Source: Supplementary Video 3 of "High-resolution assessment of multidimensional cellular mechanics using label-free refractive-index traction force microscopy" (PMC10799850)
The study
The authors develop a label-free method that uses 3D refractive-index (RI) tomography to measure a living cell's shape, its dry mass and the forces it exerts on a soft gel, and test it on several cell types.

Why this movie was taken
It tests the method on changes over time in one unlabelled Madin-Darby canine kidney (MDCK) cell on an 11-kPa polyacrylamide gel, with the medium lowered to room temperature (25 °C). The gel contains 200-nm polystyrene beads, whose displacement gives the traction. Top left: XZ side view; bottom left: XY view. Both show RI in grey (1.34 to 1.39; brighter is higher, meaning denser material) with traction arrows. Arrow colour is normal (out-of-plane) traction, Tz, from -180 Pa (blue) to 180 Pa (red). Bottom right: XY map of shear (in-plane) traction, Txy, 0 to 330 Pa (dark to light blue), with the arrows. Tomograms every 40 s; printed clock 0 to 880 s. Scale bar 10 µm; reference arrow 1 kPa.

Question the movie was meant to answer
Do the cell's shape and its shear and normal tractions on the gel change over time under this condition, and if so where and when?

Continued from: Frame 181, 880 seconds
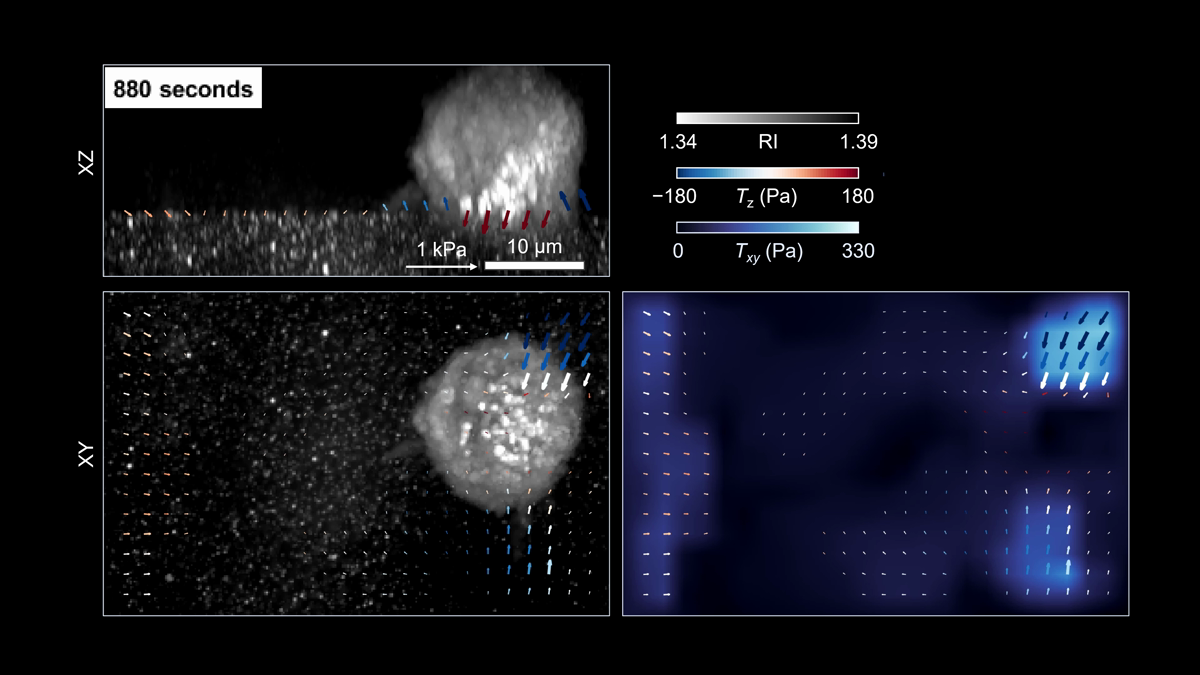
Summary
An MDCK cell probably holds its shape by balancing actomyosin contraction against adhesions to the gel, which resists with equal and opposite force. At 0 s the cell was tapered and pulled inward at three vertices. Until about 280 s its outline barely changed, but load shifted among and within these anchors, and dense lumps appeared along the narrow tail by 240 s. The tail tip then crept inward about 2 µm by 360 s and about 8 µm more by 560 s. Its paired upward pull and downward push moved with it, suggesting that adhesions slid or released in turn. By 600 s the tail had recoiled about 10 µm in one step and the gel beneath it largely relaxed. The cell then rounded, growing from roughly 11 µm tall at the start to over 14 µm, while downward push strengthened beneath the body and upward pull persisted at its margins. From 720 to 880 s the lower corner yielded, leaving a thin strand behind, and the body shifted toward the stronger upper corner. Probably, then, adhesion failed locally while contraction persisted. The molecules responsible were not imaged.

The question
Yes: shape, shear and normal traction all change. The movie answers where and when clearly for this cell, but not why. Between 0 and 240 s, normal traction changes at the vertices, and lower-corner shear rises to 120–160 s and falls back, under a nearly constant shape. By 560 s, shear and the normal-force boundary have moved inward with the tail; 600 s shows its collapse. At 720 s, strong downward push lies under the rounded body, with upward pull at both remaining corners. By 880 s, lower-corner shear is low and upper-corner shear has eased but remains highest. Forces near the field edges are less certain: a band of about 65 Pa stays there after the tail has gone. One cell without a warm control cannot establish that cooling caused this.

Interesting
First, load moved inward before the tail snapped, perhaps because outer adhesions failed and overloaded those behind. At 400 s the upward pull had already spread under the tip, ahead of the retreating edge. The sequence is clear, the mechanism moderately likely. Faster imaging of labelled paxillin with traction, with and without a myosin inhibitor, could test it.

Second, mean in-plane traction dropped by over a third in the single step when the tail let go, and downward push then intensified as the cell rounded. Contraction may shift from stress fibres to a tense cortex that pressurises the body. I am moderately confident; imaging actin and myosin, and measuring cortical tension by atomic force microscopy, would test this.

Third, the cell's apparent refractive index rises before it rounds, peaks around 640 to 680 s and then falls somewhat. Up to about 300 s the gel brightens too, so that part may be a baseline drift; afterwards the cell gains much more than the gel, at nearly constant height until 560 s. The cell may lose water and concentrate its dry mass as it retracts, then partly recover. But both views are projections that show the densest material along each line of sight, and granules crowd together. My confidence is low. Total volume and dry mass from the full tomograms would separate these: water loss predicts falling volume at constant mass.

